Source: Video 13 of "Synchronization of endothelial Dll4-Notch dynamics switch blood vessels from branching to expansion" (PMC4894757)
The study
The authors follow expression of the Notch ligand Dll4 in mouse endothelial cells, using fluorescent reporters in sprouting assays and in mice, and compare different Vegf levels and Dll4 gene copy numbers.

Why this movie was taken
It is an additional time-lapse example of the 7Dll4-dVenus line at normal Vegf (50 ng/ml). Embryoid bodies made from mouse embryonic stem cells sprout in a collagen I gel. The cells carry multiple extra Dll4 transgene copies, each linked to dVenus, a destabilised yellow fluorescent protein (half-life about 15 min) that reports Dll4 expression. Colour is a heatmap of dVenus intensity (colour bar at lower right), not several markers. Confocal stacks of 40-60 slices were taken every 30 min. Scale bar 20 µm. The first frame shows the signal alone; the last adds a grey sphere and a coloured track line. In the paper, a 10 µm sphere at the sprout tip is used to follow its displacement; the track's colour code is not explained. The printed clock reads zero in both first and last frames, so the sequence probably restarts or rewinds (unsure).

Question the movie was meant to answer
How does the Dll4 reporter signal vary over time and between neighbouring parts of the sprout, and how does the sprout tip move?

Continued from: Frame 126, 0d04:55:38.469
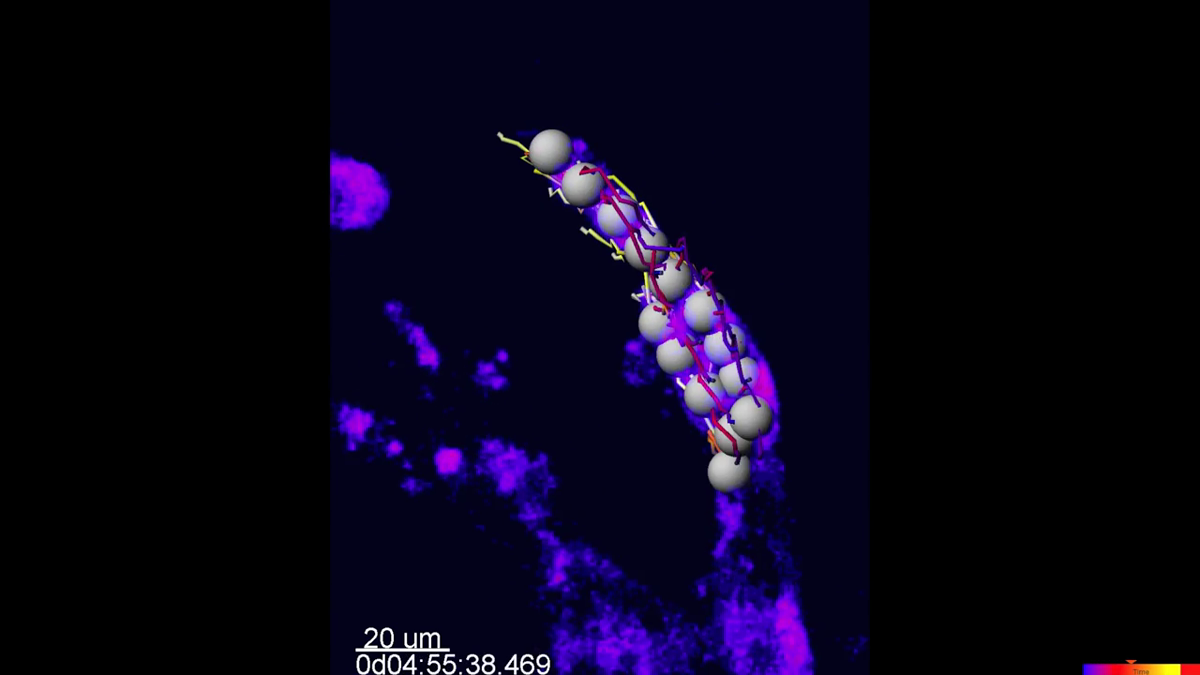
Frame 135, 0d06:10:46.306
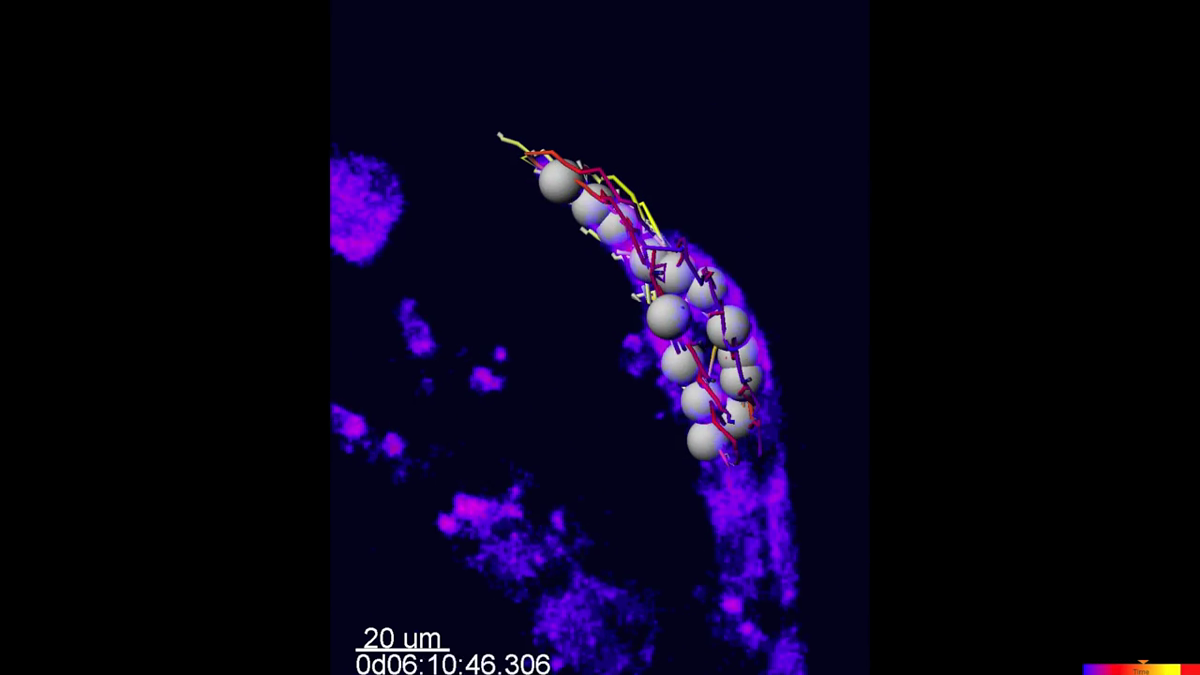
The sprout switches from extension to compaction: the leader withdraws while the trailing part closes up behind it. The tip sphere gains about 5 µm by 5 h 20, drops back 3-4 µm by 5 h 45, then another 6 µm by 6 h 10. The stall noted earlier was therefore probably the start of retraction, although a faint process still extends ahead of the sphere, so the sphere may overstate the early loss.

The rearmost sphere meanwhile advances about 8 µm, mostly by 5 h 45, and the chain shortens from about 79 to 64 µm. Its rearward step at 4 h 55 was thus brief, weakening it as evidence for sustained two-way movement. Contraction of linked cells or followers pushing up could explain this, as could sphere re-linking.

The dVenus peak on the outer flank shifts toward the shoulder by 5 h 45, then evens out, again favouring no stable Dll4 winner. Signal fills the stalk as the base empties, which supports cells moving forward over new expression alone.

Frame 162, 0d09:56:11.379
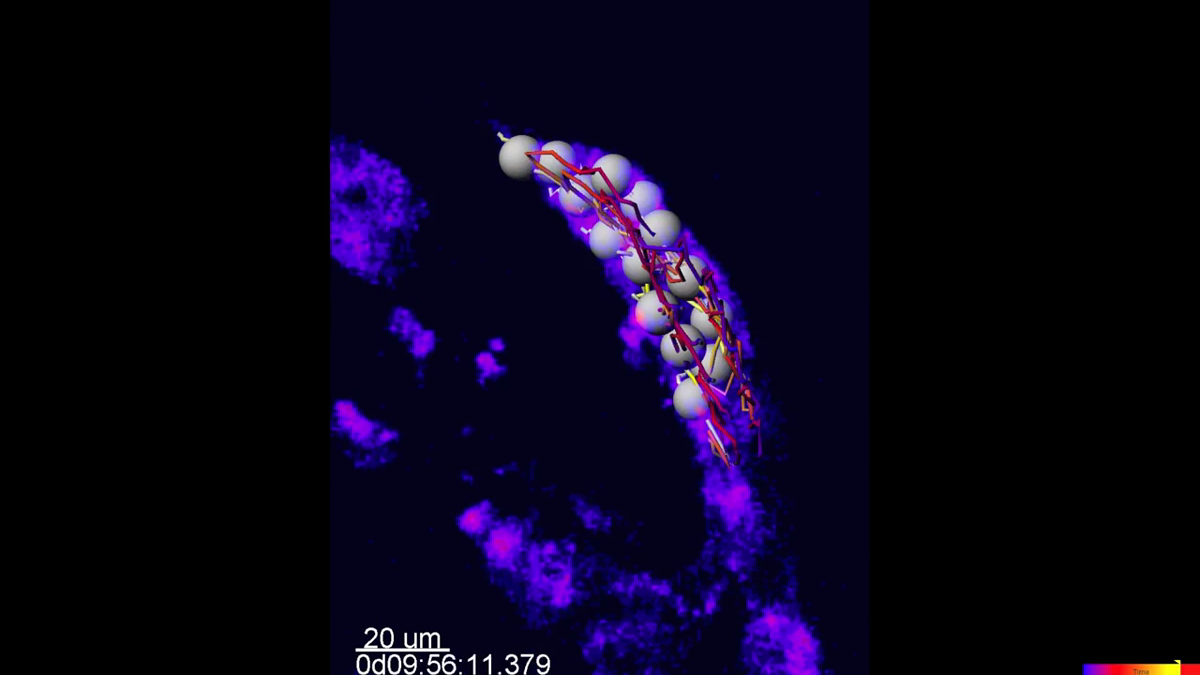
The front of the sprout retreats and re-extends while its middle holds its place, and the rear appears to catch up later. The tip sphere slips back about 7 µm by 7 h 25. The rearmost sphere drops back a similar distance, but the inner bud stays put and outer-strand dVenus moves forward at the same time, so that rear step is probably re-linking rather than true retreat. The front then advances some 13 µm by 8 h 41, stretching the chain from about 65 to 74 µm. It pauses until 9 h 06, slips back about 2 µm by 9 h 30, then gains about 6 µm while the rearmost sphere jumps roughly 12 µm forward. That last jump may partly be re-linking too.

During re-extension the distal spheres change from single file to two abreast. This strengthens the idea that followers move up beside the leader, although lateral spreading of one cell remains possible. The dVenus peak on the inner shoulder brightens from about 9 h, well behind this advancing front, so a local rise in Dll4 again does not mark the most advanced part. The neighbouring strand now appears joined to the stalk base, which fits contact without proving it.

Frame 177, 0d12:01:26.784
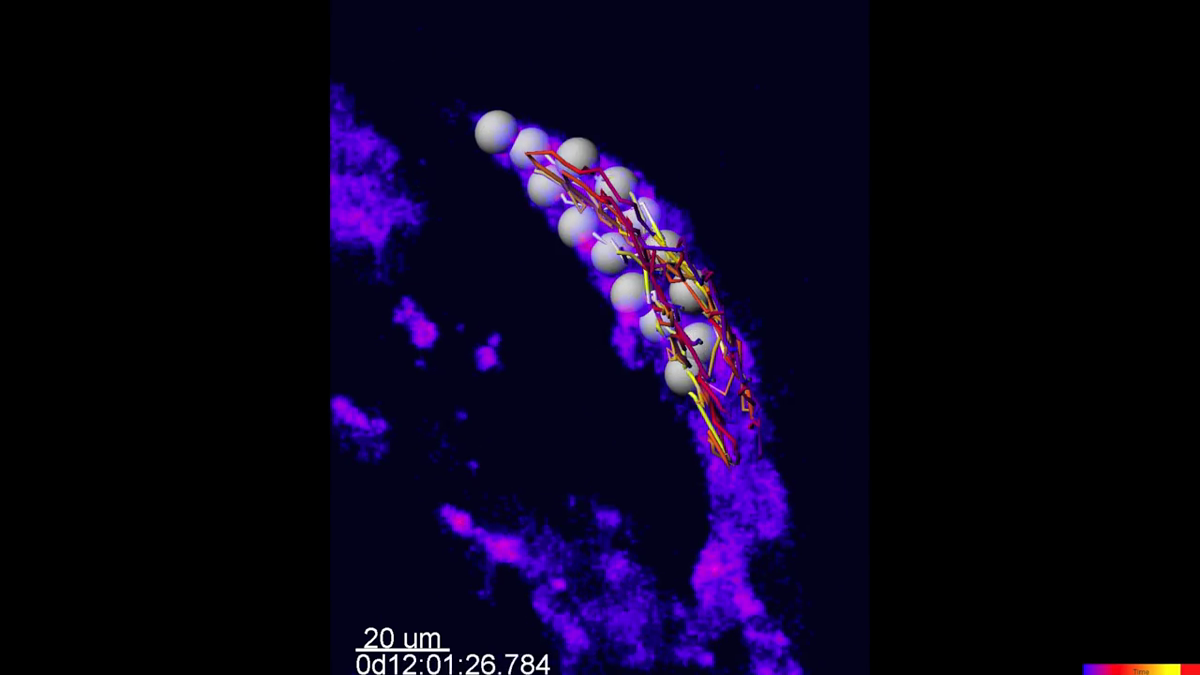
The front of the sprout advances nearly as a unit while another endothelial cell, or group of cells, probably joins the stalk behind it. The tip sphere slips back about 2 µm by 10 h 21, gains roughly 7 µm by 11 h 11, then nearly stalls. The rearmost sphere makes a single forward step of about 5 µm by 10 h 46, so the chain stays at 63-67 µm. That near-constant length weakens my earlier idea that the leaders draw up their rear. Falling Dll4 expression better explains the shortening of the dVenus-rich domain.

The bright body that enters from the base comes alongside the rear spheres by 11 h 36 without visibly pushing them forward, and remains a distinct peak on the outer flank at 12 h. The stalk near the base widens from about 10 to 15 µm or more as it passes, favouring added cells over reporter change alone. No sphere follows this body, so the tracks miss this possible recruitment and cannot confirm two-way movement. The inner-shoulder peak dims but persists.

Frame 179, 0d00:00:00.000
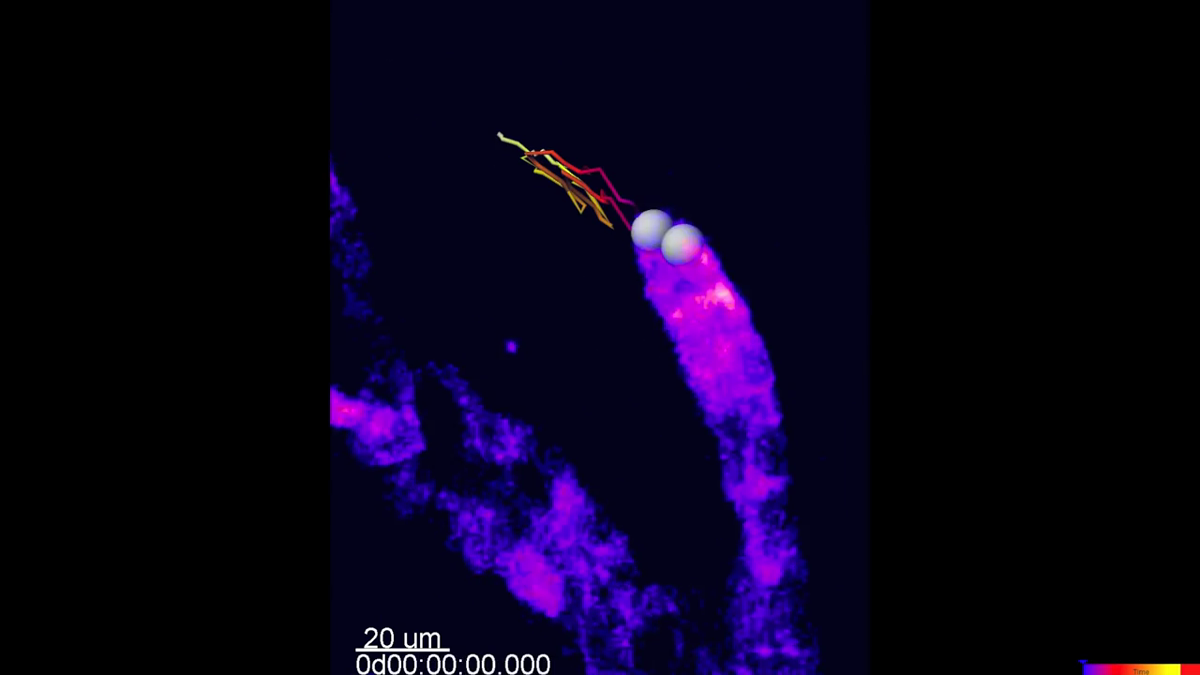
The sprout has not retracted. The clock and the neighbouring endothelial structures are back at the first time point, so there is no new Dll4 change, only a second analysis restricted to the tip.

Two spheres now sit at the front. With track colour running early to late, the leading edge advances about 30 µm, reverses roughly 15-20 µm, then pushes out to end near 40 µm ahead. That is about 3 µm per hour net, but the stepwise path is more than twice as long, supporting cycles of protrusion and retraction over steady migration. The two paths start slightly apart and then share much of the same route, as expected if both follow one leading structure; they do not show two cells.

With the stalk uncovered, the strongest visible dVenus patch lies about 25 µm behind the leading edge, on the outer flank. The patch nearer the tip seen at the start, almost equally bright, now lies under the rear sphere close to the outer lobe's edge. The brightest patches therefore lie behind or beside the most advanced edge from the start, although one elongated tip cell could span both.

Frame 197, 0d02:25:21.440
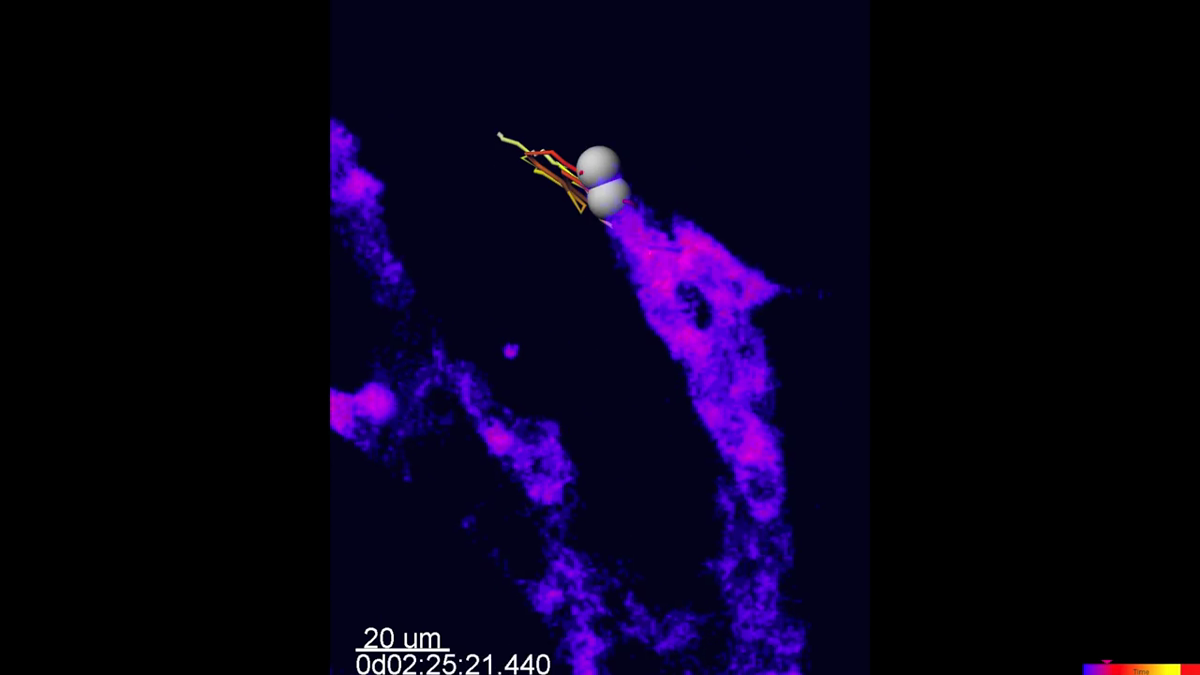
The same first 2 h 25 min replays, and it now shows the leading lobe pulling ahead of its neighbour while the stalk behind appears to move up too. The spheres start side by side, but by 45 min both sit on the inner lobe, where they stay about 6-8 µm apart. The front sphere creeps about 5 µm between 45 min and 2 h, then both jump roughly 8 µm in 25 min, as expected for one structure protruding in a burst. The outer lobe hardly advances and soon has no sphere, so these tracks omit the non-leading side. Its sphere's early crossing may be re-linking.

With the stalk uncovered, the two stalk dVenus patches can be followed forward about 8-12 µm, mostly after 70 min, until they merge with the leading domain. This supports movement of expressing stalk cells as the main source of the apparent rearward spread. Leading-edge Dll4 remains hidden beneath the spheres.

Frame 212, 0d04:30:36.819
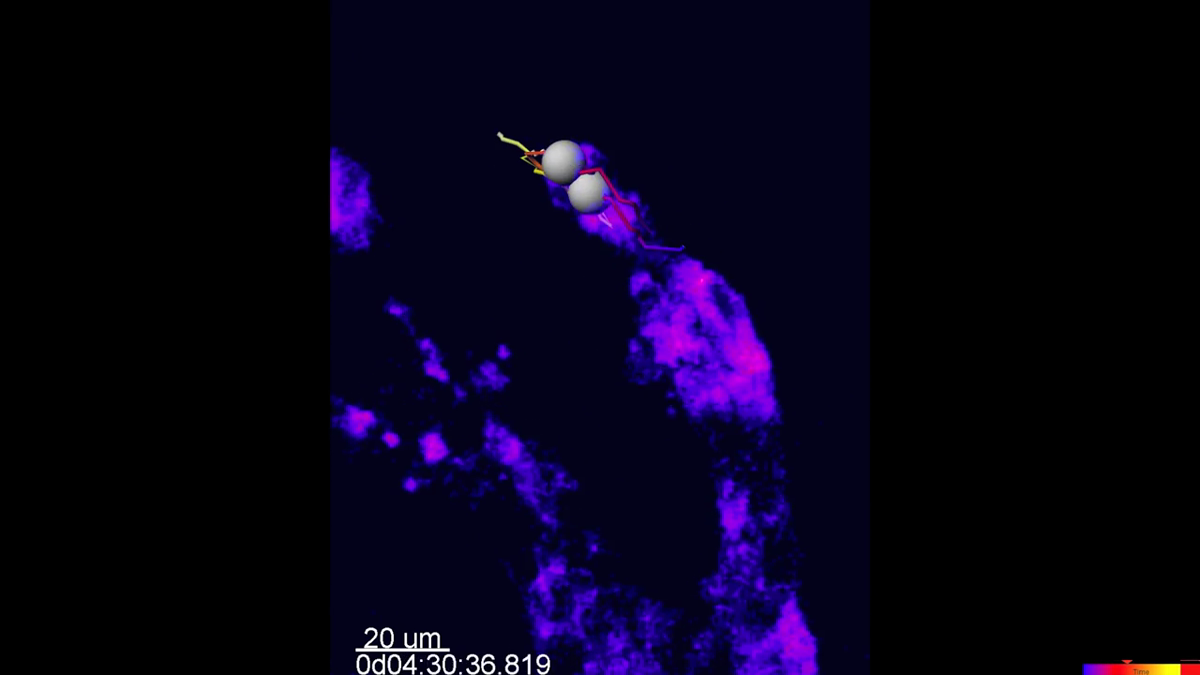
The sprout separates into a leading structure that moves forward and a follower group that compacts from both ends. Both tip spheres advance 2-4 µm by 2 h 50, slip back by 3 h 40, then move forward again, with the front one ending about 7 µm ahead. Their matched reversal, with spacing of only about 6-8 µm, fits one structure cycling between protrusion and retraction. Moderate dVenus beside the spheres shows that the leader still expresses Dll4, below the followers' peak.

Behind it, a stalk dVenus patch shifts forward about 15 µm by 3 h 40 in small, successive steps, so expressing cells probably move up and leave the stalk dim behind them. After 3 h 40 the outer lobe's distal edge draws back about 5 µm, and the inner strand linking leader to followers thins and dims into the dVenus-poor neck. That suggests stretching or parting cells, though local reporter loss could mimic it, and a dim bridge may persist.

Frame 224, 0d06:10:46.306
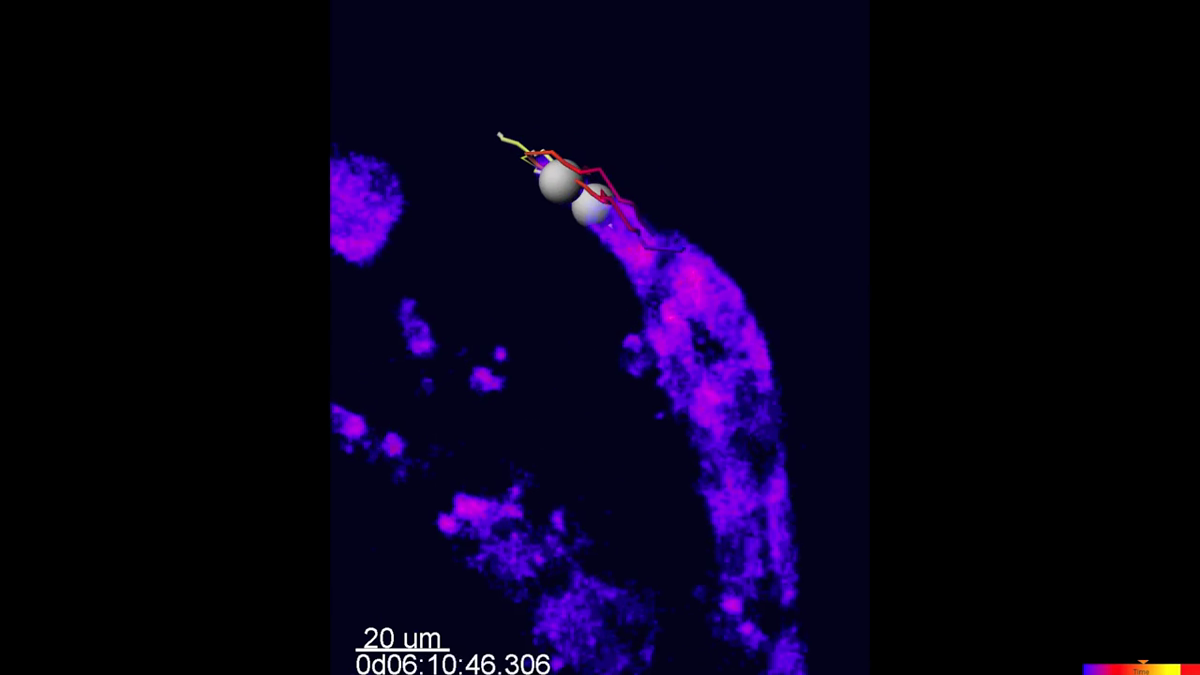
The leading structure extends, then recoils as a unit while expressing cells behind it close the gap. Both tip spheres advance about 7-9 µm by 5 h 20, then reverse about 3-4 µm and another 6 µm by 6 h 10. Their spacing stays near 8-10 µm throughout, so the leader retracts rather than simply losing reporter at its end.

The outer follower strand reaches forward into the dVenus-poor neck, which is faintly bridged at 4 h 55 and continuous, though still dim, by 5 h 20, while the leader is still advancing. Renewed contact could restore traction and Notch signalling between leader and followers, but new Dll4 expression in a dim bridge could look the same. By 6 h 10 the leader's rear is about as bright as the followers.

The slit between the strands lengthens to about 15 µm, then shrinks to about 7 µm, as expected if parallel cells part and re-adhere; a changing lumen remains possible. Behind them, base signal moves forward until the stalk is filled.

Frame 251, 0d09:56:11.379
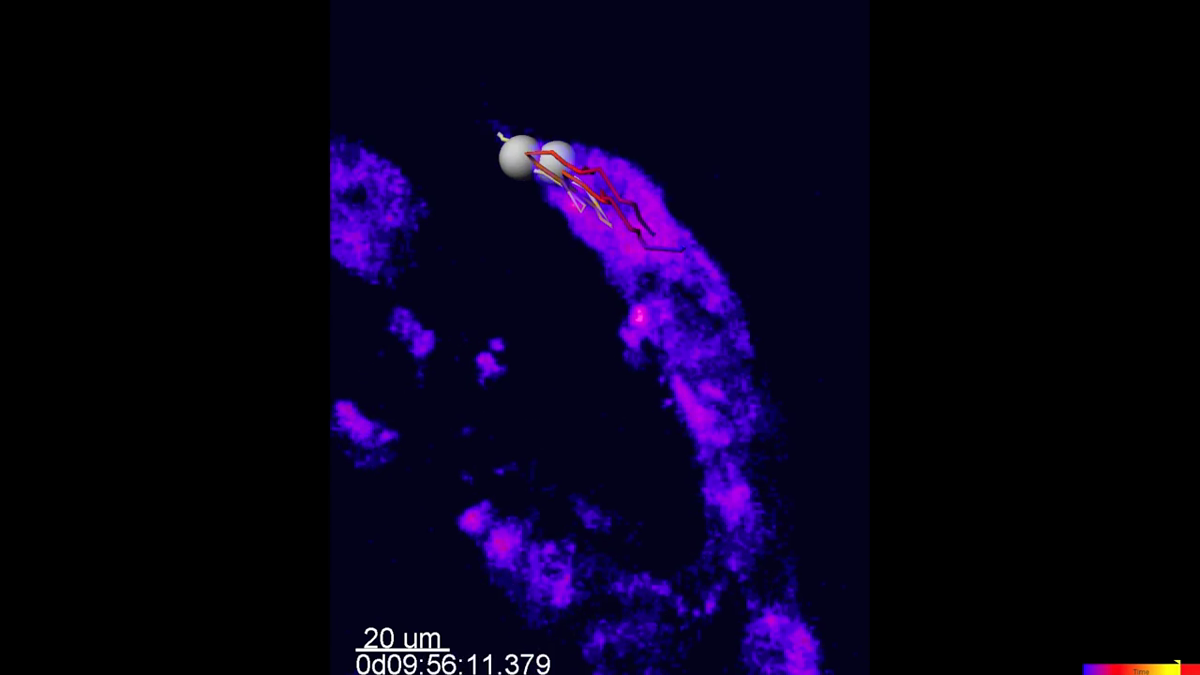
The leading structure retracts, then re-extends and broadens, while expressing cells from further back probably close up behind it. Both tip spheres fall back about 7 µm by 7 h 25, then advance some 13 µm by 8 h 41, slip back about 2 µm by 9 h 30, and gain about 6 µm by 9 h 56. Their spacing stays near 8-10 µm, but the rear sphere swings toward the outer flank as the thin front becomes a broad wedge, suggesting lateral spreading or a second cell drawing alongside.

A small dVenus-positive bud on the inner shoulder hardly moves throughout, so the retraction is confined to the front. Meanwhile the outer strand's brightest part shifts forward roughly 25 µm by 7 h 50 and merges with the followers. A second body moves up some 20 µm behind it after 7 h, then dims, leaving a thin stalk that is continuous again by 9 h 06. The slit does not simply fill: a dim core remains between brighter margins, perhaps a lumen, nucleus or intercellular space. By 9 h 56 Dll4 is fairly even across the front, while the sharpest peak sits beside the bud, about 45-50 µm behind.

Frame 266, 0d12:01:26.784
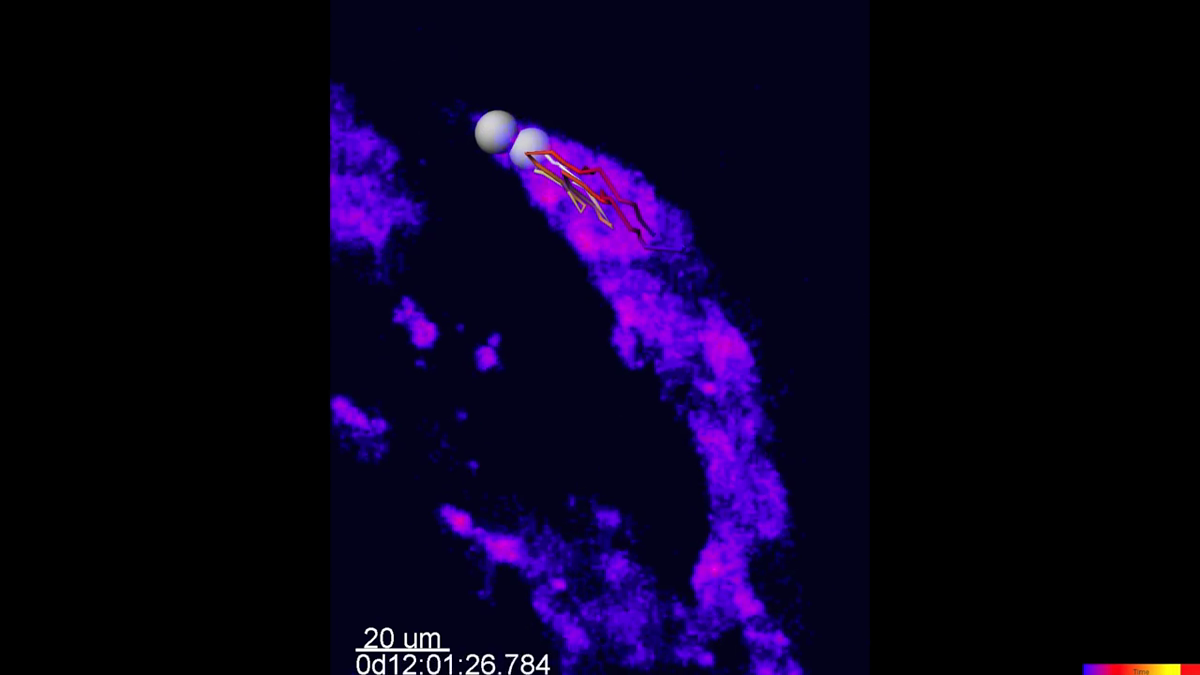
The sprout probably receives expressing cells from its base faster than its tip advances, so the stalk thickens. Both tip spheres slip back about 2 µm by 10 h 21, gain about 7 µm by 11 h 11, then only about 2 µm more. Their spacing stays near 8-10 µm, which again fits one structure. The bright body from the base travels some 60 µm along the outer stalk, slowing from about 17 to 10 µm per 25 min after 10 h 21, and remains distinct just behind the level of the inner bud. Its stepwise path makes migration of a cell or group likelier than a wave of Dll4 expression. Aortic explant sprouts likewise need a constant supply of cells from their base to branch forward (PMC6594931). The body is still about 65-70 µm behind the tip, so it has not competed for the lead.

The inner patch's rearward shift is less convincing: by 11 h 36 a dimmer patch remains near its old position while another brightens at the base. Two-way movement therefore remains unproven. In the leading domain, Dll4 becomes slightly higher along the inner flank, 15-30 µm behind the tip.

